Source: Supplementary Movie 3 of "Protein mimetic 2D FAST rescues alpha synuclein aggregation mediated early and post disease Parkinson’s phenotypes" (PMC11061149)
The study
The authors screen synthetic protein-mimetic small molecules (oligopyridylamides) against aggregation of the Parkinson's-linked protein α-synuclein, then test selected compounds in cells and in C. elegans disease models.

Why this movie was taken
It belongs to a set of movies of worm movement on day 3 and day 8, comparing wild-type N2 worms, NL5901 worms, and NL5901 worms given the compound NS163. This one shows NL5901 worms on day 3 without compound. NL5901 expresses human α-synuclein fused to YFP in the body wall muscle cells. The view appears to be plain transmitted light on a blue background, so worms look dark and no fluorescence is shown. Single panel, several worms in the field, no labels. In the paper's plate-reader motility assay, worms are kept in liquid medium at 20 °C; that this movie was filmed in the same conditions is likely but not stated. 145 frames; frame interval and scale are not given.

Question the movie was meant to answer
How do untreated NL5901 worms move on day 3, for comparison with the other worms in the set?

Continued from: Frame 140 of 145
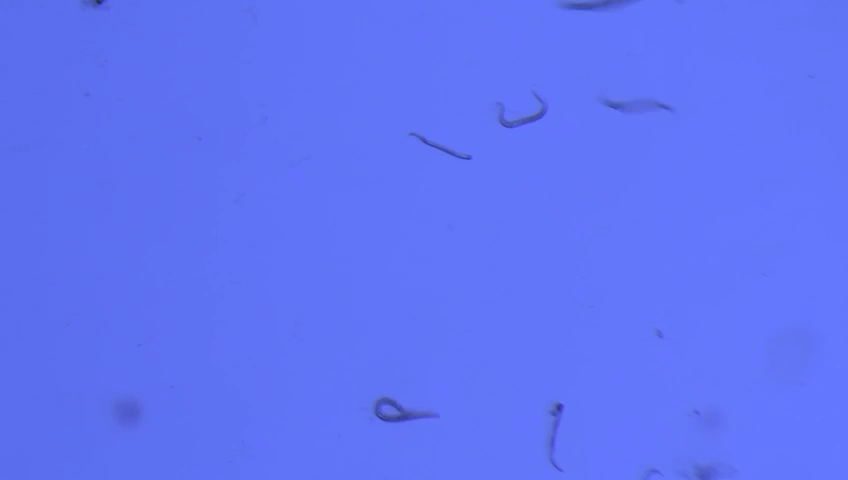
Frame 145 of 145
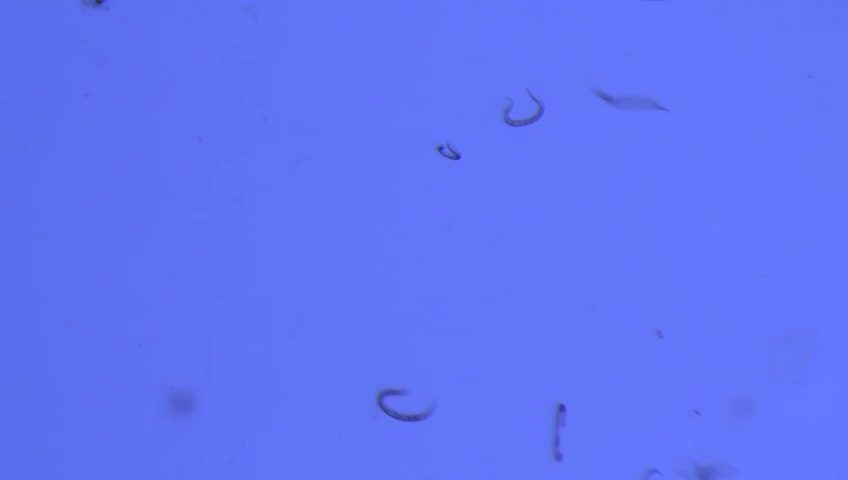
The right-hand worm's motor circuit makes a full side-to-side switch in consecutive frames, from upward-opening C at 141 through an S to the opposite arch at 144, then unbends. This half cycle fits its five-frame rhythm, so the rhythm is not a sampling artefact. The new bend starts at the upper left end and spreads right toward a tapered tip, making the left end the probable head, as expected after its earlier turn.

The larger lower worm opens its ring, and the end that emerged on the ring's right side bends the other way by 143, but the old hook persists and the body returns to a same-side C by 145. The reversal is probably cut short. The small worm folds from both ends into a tight ring without contact, while the middle worm's U narrows only slightly. The smaller lower worm shortens at 145 as its second end also folds, probably out of the focal plane.

Day-3 NL5901 muscle thus still supports regular swimming alongside slow, coiling states; whether α-synuclein contributes requires the N2 comparison.

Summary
Cholinergic motor neurons contract muscle on one side of the worm while GABAergic neurons relax the other (known from other work), so each thrash reports how well circuit and muscle switch sides. All times are frame numbers, since no interval is given; the step before every fifth frame covers about twice the usual time. From frames 1–6 the day-3 worms swing between opposite bends, the large worm completing a cycle in about five frames. New bends usually start at one end and spread along the body (frames 16, 21, 141–145), as expected for travelling waves. Some worms interrupt this rhythm with one-sided coils: the middle worm coils around frames 25–34 and then uncoils, the larger lower worm coils around 46–57 and 129–139, and its smaller neighbour about 100–114. The right-hand worm coils at 91–98 and comes out facing the other way, probably a turn. Most coils release, at least partly. The large worm, irregular at first, swims steadily from about frame 57 until it is mostly out of view near 110, and the right-hand worm keeps its rhythm from about 101 to 145, both at roughly 4.5 frames per cycle. Neither shows evident fatigue.

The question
The movie answers this partly. Untreated day-3 NL5901 worms are mobile and bend strongly both ways, but their behaviour is mixed: regular thrashing in some (frames 57–99, 101–145), slow waves or prolonged coils in others (25–34, 46–57, 100–114, 129–139). No worm seen throughout is permanently paralysed. In the day-3 N2 movie a steady swimmer takes about 5.3 frames per cycle, and several N2 worms also close into rings held for several frames, one of them emerging turned round. Rings also appear in the day-3 NS163-treated movie. So nothing obvious separates the best NL5901 swimmers from N2 here, and coiling is not peculiar to NL5901. The intervals may differ between files and about six worms are too few for a population average, so there is no absolute thrash rate and mild slowing remains possible. Nothing here shows whether coiling or slowing comes from α-synuclein.

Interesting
1. Reversible coils alternate with normal bending (frames 25–39, 91–99, 100–117). Some are probably turns: in crawling worms, coils combine the body wave with a pulse of head bending and reorient the animal (PMC5030097). Others, held longer, could reflect delayed inhibition or slow muscle relaxation. I am confident of the coils, less of their cause. Blinded scoring of coil duration and heading change in N2 and NL5901, with red calcium imaging of muscle, would separate these.

2. The large and right-hand worms share a similar cycle despite different sizes, while the middle worm is several times slower. Perhaps the rhythm is intact in some worms and interrupted or slowed in others. Confidence is moderate, because sampling is coarse and uneven. Faster filming, followed by YFP inclusion counts in each tracked worm, would test whether inclusion load predicts interruptions.

3. Relaxation can be regional: the smaller lower worm straightens one half while the other stays folded (frames 129–144). Local muscle weakness or failed wave propagation could do this. Confidence is low, since coiled worms also turn edge-on, as the short rods show. Two-angle filming with curvature maps, compared with local inclusion density, would test it.

